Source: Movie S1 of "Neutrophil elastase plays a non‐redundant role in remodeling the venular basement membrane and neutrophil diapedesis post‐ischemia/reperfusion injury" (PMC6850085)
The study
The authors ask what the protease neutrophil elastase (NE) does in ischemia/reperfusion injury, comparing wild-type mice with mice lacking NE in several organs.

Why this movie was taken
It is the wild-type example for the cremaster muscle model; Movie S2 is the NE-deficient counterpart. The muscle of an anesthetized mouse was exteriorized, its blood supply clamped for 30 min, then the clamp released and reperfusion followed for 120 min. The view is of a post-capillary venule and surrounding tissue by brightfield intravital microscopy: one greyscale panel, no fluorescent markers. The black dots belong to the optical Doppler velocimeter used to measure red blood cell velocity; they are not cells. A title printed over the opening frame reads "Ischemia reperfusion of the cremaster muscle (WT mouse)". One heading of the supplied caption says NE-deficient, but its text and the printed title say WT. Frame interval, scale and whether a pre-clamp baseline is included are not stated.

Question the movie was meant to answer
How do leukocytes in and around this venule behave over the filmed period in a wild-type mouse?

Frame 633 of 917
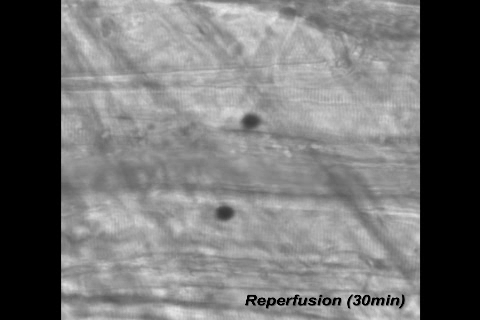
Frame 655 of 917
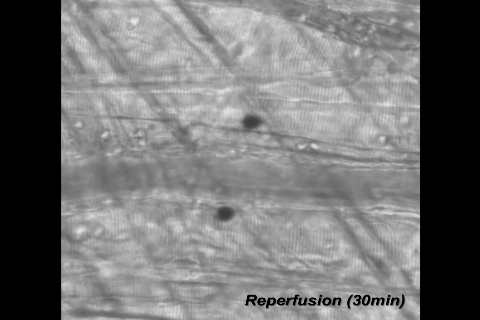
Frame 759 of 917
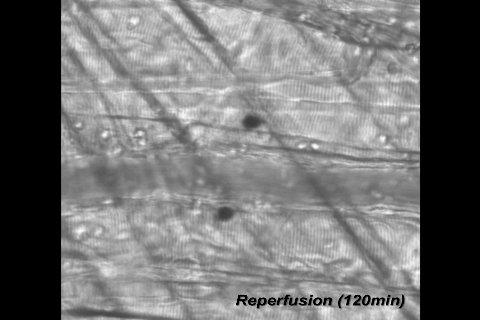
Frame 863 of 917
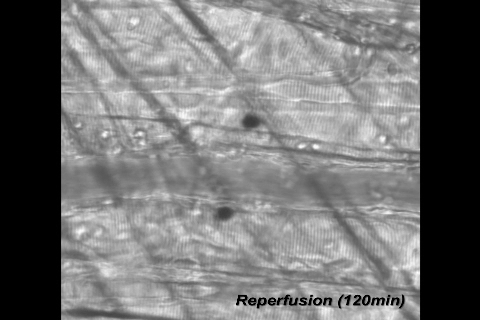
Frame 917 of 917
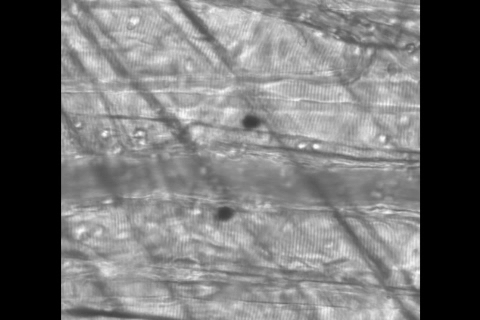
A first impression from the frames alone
The perivascular pair may slowly separate, so at least one cell outside the venule may be crawling. Frames: across the contact-sheet close-ups the gap between the two bodies seems to widen gradually. The upstream body stays put while the downstream one shifts by roughly a third of a cell diameter in the flow direction. The trend runs through many frames and survives the focus changes, whereas a stage shift would move both bodies together. This corrects my earlier notes, which said the pair kept its spacing. Established: emigrated neutrophils can crawl in the pericyte and perivascular layer. Inference: a motile cell here would favour an emigrated leukocyte over a pair of resident cells, and would be the only extravascular migration visible in this movie. The shift is small and was judged by eye.

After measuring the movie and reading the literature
One of two bright perivenular bodies slowly shifts
Beside one wild-type mouse muscle venule two hours after blood flow returned, one of two bright bodies slowly shifts about 1.6 pixels (roughly 1 micrometre) away from its nearly still neighbour, but the movie cannot show whether this is a crawling white blood cell or one cell changing shape.

What cannot be tested comes first. The bodies are unlabelled, their depth is unknown, the time scale is not given, and neither moves a whole cell length. Crawling, cell type and position within the pericyte or basement-membrane layer are therefore untested here.

What is seen concerns one pair in one clip of one wild-type venule after two hours of reperfusion. Once the crossfade and refocus are left out, the distance between the two bright spots grows steadily from 13.2 to 14.85 pixels. The downstream spot accounts for most of this. Measured against five tissue landmarks it advances along the vessel while the upstream spot has no net trend; both its edges advance, and a simple translation describes it better than stretching or rotation alone. A second tracker agrees and recovers artificial shifts. The trend survives adjustment for focus. The first reader's observation is confirmed, but the shift, roughly one micrometre by an assumed sarcomere length, is nearer a sixth than a third of a cell.

Several measurements weaken the reading of a crawling cell. The faint grey zone between the spots shifts by an intermediate amount, and from frame 865 the upstream spot also starts to move. Both would be expected if the spots are two ends or lobes of one elongating cell, although some signal may leak from the moving edge. The downstream spot also rotates, and its separation retains a weak link to focus. I still favour an emigrated leukocyte creeping beside a nearly still one, at about 0.48, over one cell changing shape, at about 0.35.

The claim that this would be the only extravascular migration in the movie is not secure either way. By one rule 7 of 122 bright features shift in this clip, 4 of 108 in the NE-deficient clip and 3 of 200 plain tissue patches. Only one other shifting feature is clearly a body, so general motility is not shown, and the genotypes do not differ by this count. The mesentery movie moves too much to use.

The paper plots the rise in extravasated leukocytes for this experiment (Figure 3A) and shows neutrophils in and beside the venular wall, but the text, Methods and supplementary legends I read contain no tracking of them. Emigrated neutrophils have already been tracked in the cremaster by time-lapsed video (PMC3603207), and abluminal crawling is established by confocal imaging. At best this is one uncalibrated example of a known behaviour.

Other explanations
1. One cell elongating or a cell changing shape, the two spots being its ends or lobes: about 0.35. For: cores are only about 5 px (3-4 um), spots 9-10 um apart, intermediate shift of the grey zone, late coupling of the upstream spot, rotation. Against: the downstream spot translates as a unit and the upstream spot does not deform (stretch R2 0.921 against 0.920 for no change). Not excluded.
2. Slow focus or refraction change of one highlight: about 0.09. For: weak focus correlation and large distance changes during the refocus at 643-673. Against: slope survives adjustment for focus (0.80 to 0.77), dips change separation by only about 0.04 px, other highlights stay put.
3. Motile resident cell or monocyte: about 0.05. Unlabelled, so untested.
4. Local tissue shear or stage drift: about 0.03. Against: five landmark boxes agree.
Tracking artefact: two trackers agree and injected shifts are recovered.

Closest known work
NEAREST: PMC3603207 (opened, passages): time-lapsed video tracking of emigrated neutrophils in mouse cremaster tissue, with migration velocity. Same tissue, same type of recording and behaviour; stimulus is a KC gel rather than I/R. What is left as new is only one unlabelled, uncalibrated pair in an I/R venule.
PMC6850085 (source, opened): counts and stains emigrated neutrophils after cremaster I/R; no tracking found.
PMC2649502 (opened, passages): oblique-transillumination tracking of interstitial leukocyte migration in cremaster over 5 min; MIP-1a, PAF or E. coli.
PMC9672103 (opened, passages): abluminal neutrophil motility along pericytes, confocal, TNF.
PMC6303217 (opened, passages): CXCL1-dependent sub-endothelial crawling; cells stay stationary on blockade; TNF.
PMC3448630 (opened, keyword passages): neutrophils crossing pericyte gaps and low-expression regions (abstract).
PMC11387759 (opened, passages): luminal crawling, about 3.8-5.4 um/min.
Proebstl et al. 2012 (PMC3371725): not in the open collection, not read; known only through citations.

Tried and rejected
Stage drift, tissue shear and dip-linked focus change rejected as the main cause. The low-threshold blob screen was too noisy (42 'movers' among 448, many plain texture) and was replaced by cross-correlation. A slower template fit returned no output. My first draft said at least two other extravascular bodies move: on closer view only 1 is a clear body (x98,y231; 1.49 px, rho 1.00), and even there the bright spot may shift inside a larger outline; x288,y225 (1.64 px) spreads and is not a clean body. A WT versus NE-/- difference in movers was not found (7/122 against 4/108).

